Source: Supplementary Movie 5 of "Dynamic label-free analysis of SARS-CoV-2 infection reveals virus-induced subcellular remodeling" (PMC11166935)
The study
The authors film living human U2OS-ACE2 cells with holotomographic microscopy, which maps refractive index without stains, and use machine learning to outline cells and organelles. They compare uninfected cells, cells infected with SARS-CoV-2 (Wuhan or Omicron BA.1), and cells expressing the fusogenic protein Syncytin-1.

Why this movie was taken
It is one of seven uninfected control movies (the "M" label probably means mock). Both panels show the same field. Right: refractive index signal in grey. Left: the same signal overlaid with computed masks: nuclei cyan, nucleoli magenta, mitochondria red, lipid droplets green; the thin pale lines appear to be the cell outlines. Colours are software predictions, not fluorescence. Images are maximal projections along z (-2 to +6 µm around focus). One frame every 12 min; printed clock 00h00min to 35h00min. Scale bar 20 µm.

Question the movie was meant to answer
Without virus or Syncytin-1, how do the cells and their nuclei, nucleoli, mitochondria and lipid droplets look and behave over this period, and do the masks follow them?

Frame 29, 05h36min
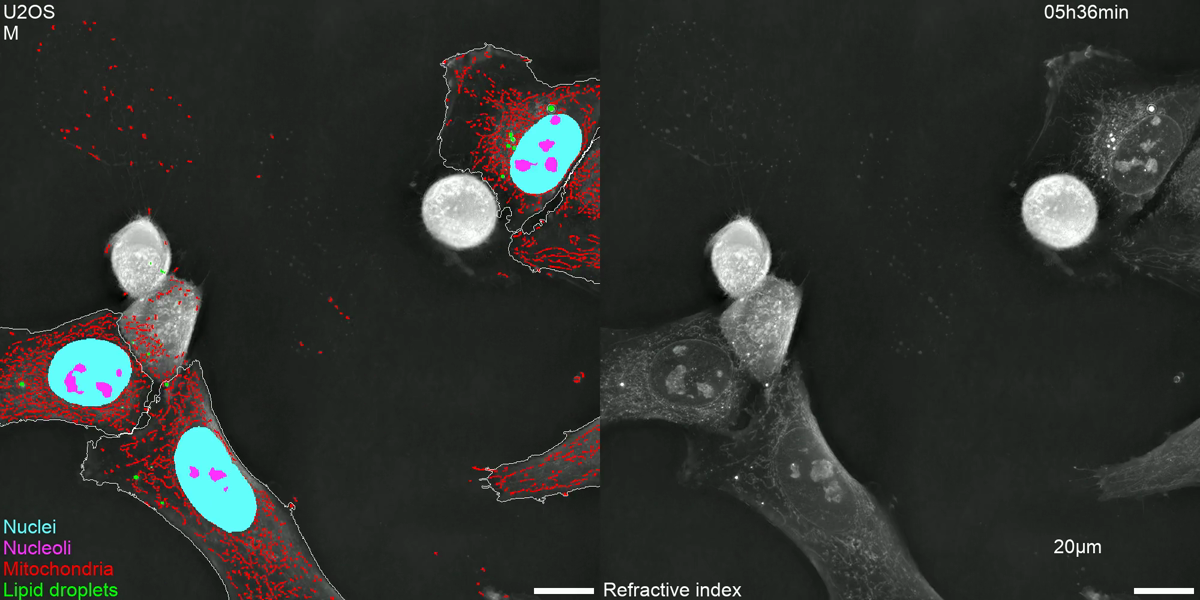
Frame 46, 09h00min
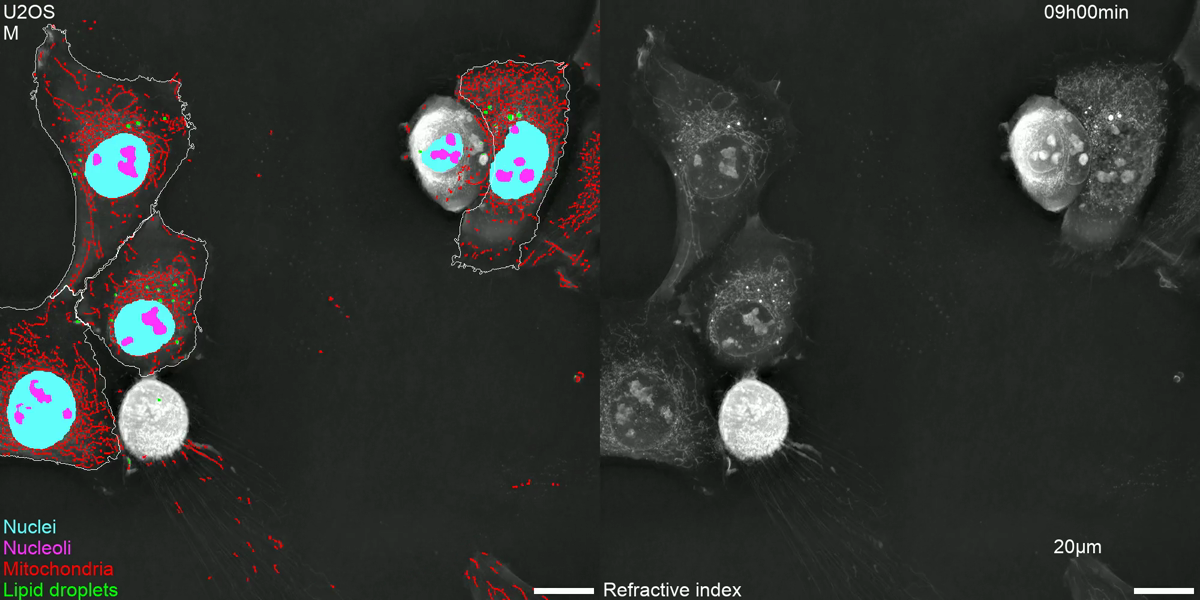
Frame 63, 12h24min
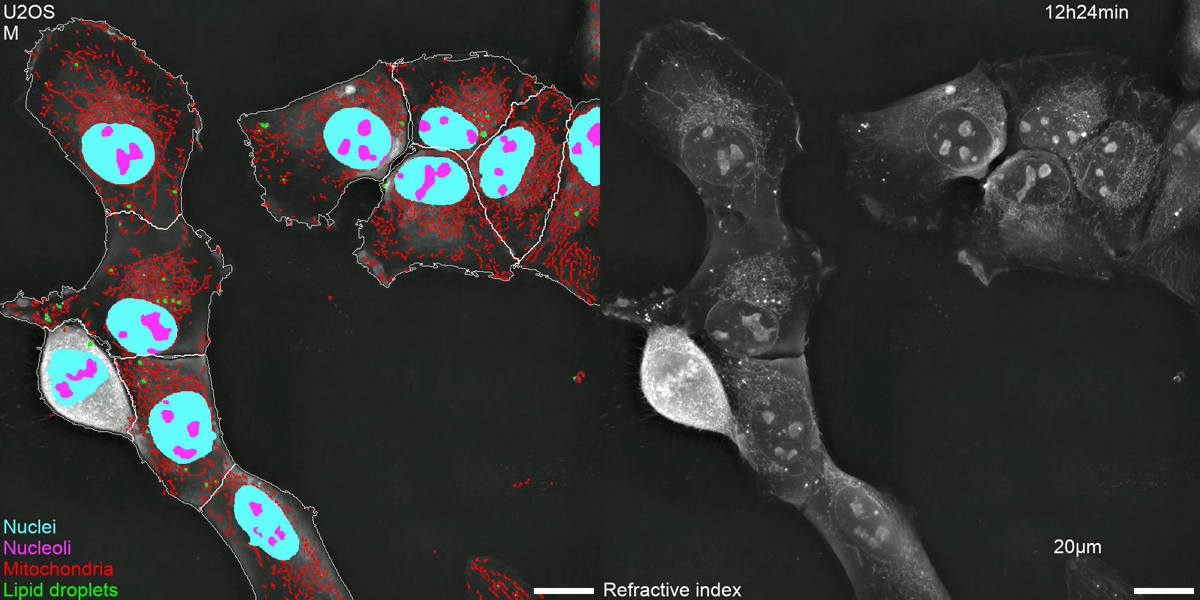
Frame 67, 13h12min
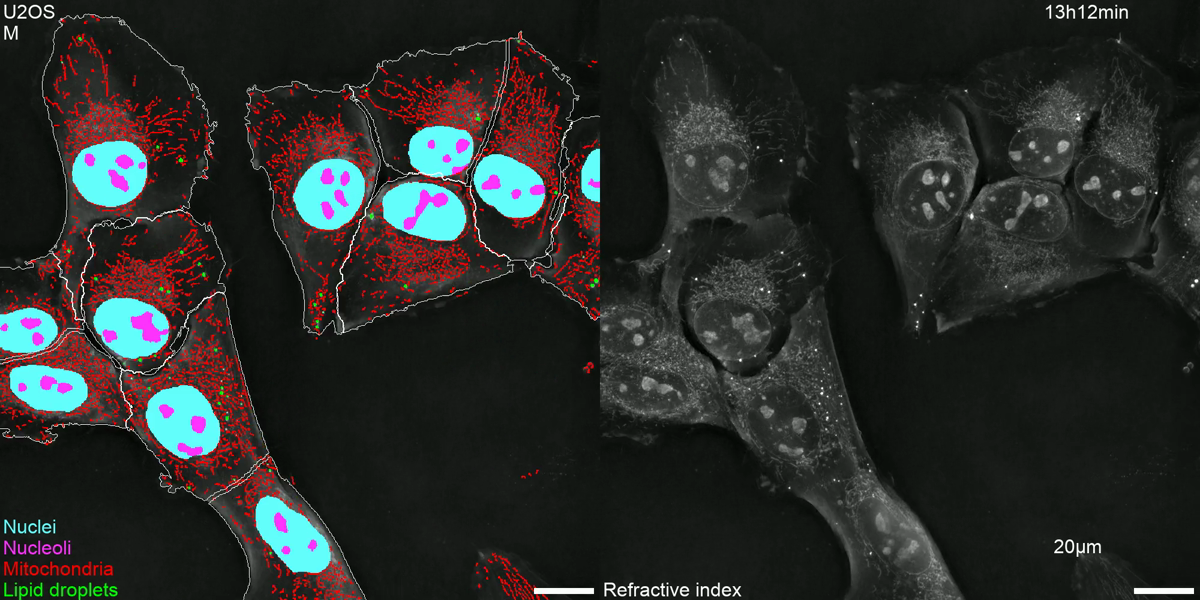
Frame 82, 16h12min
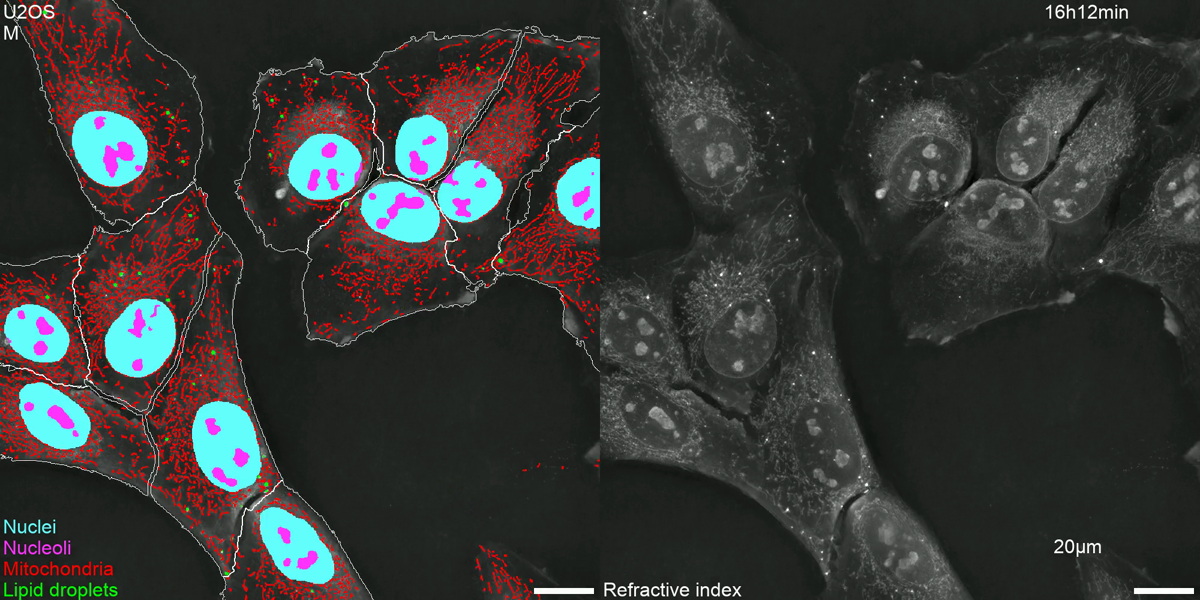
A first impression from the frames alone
A slow-spreading division yields two sisters that both become vacuolated and dense and are not seen to divide again. Seen: this cell rounds at 05h24 and is two bodies (one hazy) at about 06h00. The product stays a thick dome until about 09h36, while other daughters in the field flatten within roughly 12-36 min. Its two presumed daughters are then the two cluster cells that fill with low-index perinuclear vesicles (about 19h00-24h48). Both later become dense and contracted without dividing. One leaves the field undivided at about 29h24 (over 23 h) and the other is still undivided at 35h00 (29 h, plus the unrecorded pause). Five other sister pairs divide after an apparent 14-19 h. Established: stressed or defective mitoses can leave both daughters in a shared arrest through inherited factors. Inference: delayed spreading, vacuolation, compaction and long or arrested cycles may be one heritable lineage state. The notes treat these as separate events. This is a single family.

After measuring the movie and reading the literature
Slow-spreading sister cells that were not seen dividing again
In an uninfected culture one cell divided on top of its neighbour, and its two daughters stayed heaped up for almost four hours, later filled with clear bubbles, became dense and were not seen to divide, whereas four other sister pairs in the same movie did; this is one family, and the cause and any link between these features are untested.

What cannot be tested comes first. The movie has no cell-cycle marker, this is one family, and a cell that does not divide by the end is not proven arrested.

The observation holds. A triangular cell rounds at 05h24 partly over its neighbour and splits by 06h00, one daughter hazy and apparently on top. The two stay a bright heap holding two overlapping nuclei for 3.8-4 hours; another pair in the field flattens in about 0.8 h by the same measure. The neighbour's own anaphase is visible at 09h24, so the left two cells of the later cluster are the heap's daughters. From about 18h both fill with clear vesicles that later thin out and both become compact. The grey-level excess is clear for the lower sister but weak for the upper. One is undivided at the edge at 29h; the other at 35h. All four other pairs that could be followed divide, after 13.5-19 clock hours, so this is 1 of 5 pairs. I could not confirm the reader's fifth dividing pair. The clock hides a jump of unknown length at 12h48-13h00.

The single heritable state is only partly supported. Seen: the sisters match, and the other two cells of the cluster, equally close, stay clear and divide, which favours lineage over place. Not shown: that slow spreading belongs to the same state. The heap flattened after its neighbour rounded, suggesting a mechanical delay, but that is one event and bare substrate lay on the other side. In movie 7 two pairs spread in 1.2-2 h and all four daughters divided; this delay is shorter, so it is only a partial counterexample. Two cells of unrecorded birth, one here and one in movie 7, also go from vesicles to dense and undivided. Against a general rule, a dense undivided cell in movie 6 lacks dark vesicles, and a cell in movie 3 waits about 36 h and then divides. The whole chain was seen in 0 of 5 other control movies.

Shared sister fate is known: both daughters arrested in 10 of 64 unperturbed divisions, with inherited p21 (PMC5364389). Mitosis here was short, so a prolonged-mitosis alarm is unlikely. Nuclei had enlarged to near pre-division size, which does not suggest an early G1 stop. The source text searches, Figs 1-4 and 6 and the supplements read do not report it. I call it a new case of a known kind. Blind scoring of all seven controls, the 3D stack and reporters would decide what remains.

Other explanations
1. One heritable state producing delayed spreading, vesicles, density and non-division (first reader). For: 2 of 2 sisters. Against: vesicles, density and no seen division in 2 cells of unrecorded birth, one in movie 5 (in view about 15 h) and one in movie 7 (about 13h-35h); their births were not seen, so they do not refute it. The 2 movie 7 pairs that spread in 1.2-2 h and still divided in 4 of 4 cells (8 nuclei at the end) weigh against a graded link but are not matched to a delay near 4 h. About 12%.
2. Prolonged-mitosis alarm. For: both daughters affected. Against: about 36-48 min of mitosis. About 5%.
3. Shared place rather than lineage. For: sisters adjacent to about 24h; the third vacuolated cell is not far. Against: 2 of 2 other cells of the cluster lack comparable vesicles and divide at 23h00-23h24. About 20%.
4. Vesicles and density as signs of stress or slow cycling, unrelated to how the cell was born. For: the 2 cells of unrecorded birth. Against: the movie 6 dense undivided cell has no dark vesicles, and movie 7 cells with one or two vacuoles did divide. Compatible with (b). About 35%.
5. Censoring, not arrest. For: the movie 3 cell that divides after about 36 h. Cannot be excluded; the word arrest is not justified.
6. Wrong parentage. Against: neighbour's anaphase seen separately. About 5%.
7. Focus or display artefact. Other cells in the same frames look normal. Under 3%.

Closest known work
PMC5364389 (Barr 2017), opened at passages; nearest. Same: unperturbed cells in which sisters share fate: both cycle in 45 of 64 divisions, both arrest in 10, one arrests in 9; p21 is inherited and sister levels correlate (R=0.81). Differs: non-transformed reporter cells, defined G1 arrest, and no vesicles, density or delayed spreading in the passages read. Left as new: only the label-free appearance (vesicles, then dense) and its coincidence with a heaped birth, in one family.
Abstracts only: PMC12271079 (model of correlated cycle lengths in lineages) and PMC8703172 (spontaneous quiescence in prostate cancer cells), PMC4946878 and PMC11821534 (prolonged mitosis and p53 arrest; mitosis here not prolonged), all; PMC10359942 (mothers under glucose withdrawal preset daughter quiescence); PMC4949487 (adhesion and spindle tilt), a check.
Five searches found no paper linking delayed post-mitotic spreading to vesicles and sister non-division; none targeted vesicle formation alone except the holotomography search.

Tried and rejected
Automatic nuclear tracks for outcome: rejected, masks merge (solidity about 0.8) and the upper sister's track swaps. Dark-hole count to rank cells: rejected, it fires in gaps and around ordinary nuclei. Displacement spike at 08h00-08h12: mask-matching artefact. Binucleation: rejected, border appears. Prolonged mitosis: rejected at 12-min sampling. Origin of the third vacuolated cell: unresolved, a lamella was there by 16h36. Using movie 7 as a full counterexample to the slow-spreading link: weakened after measurement, its delays are 1.2-2 h, not near 4 h.

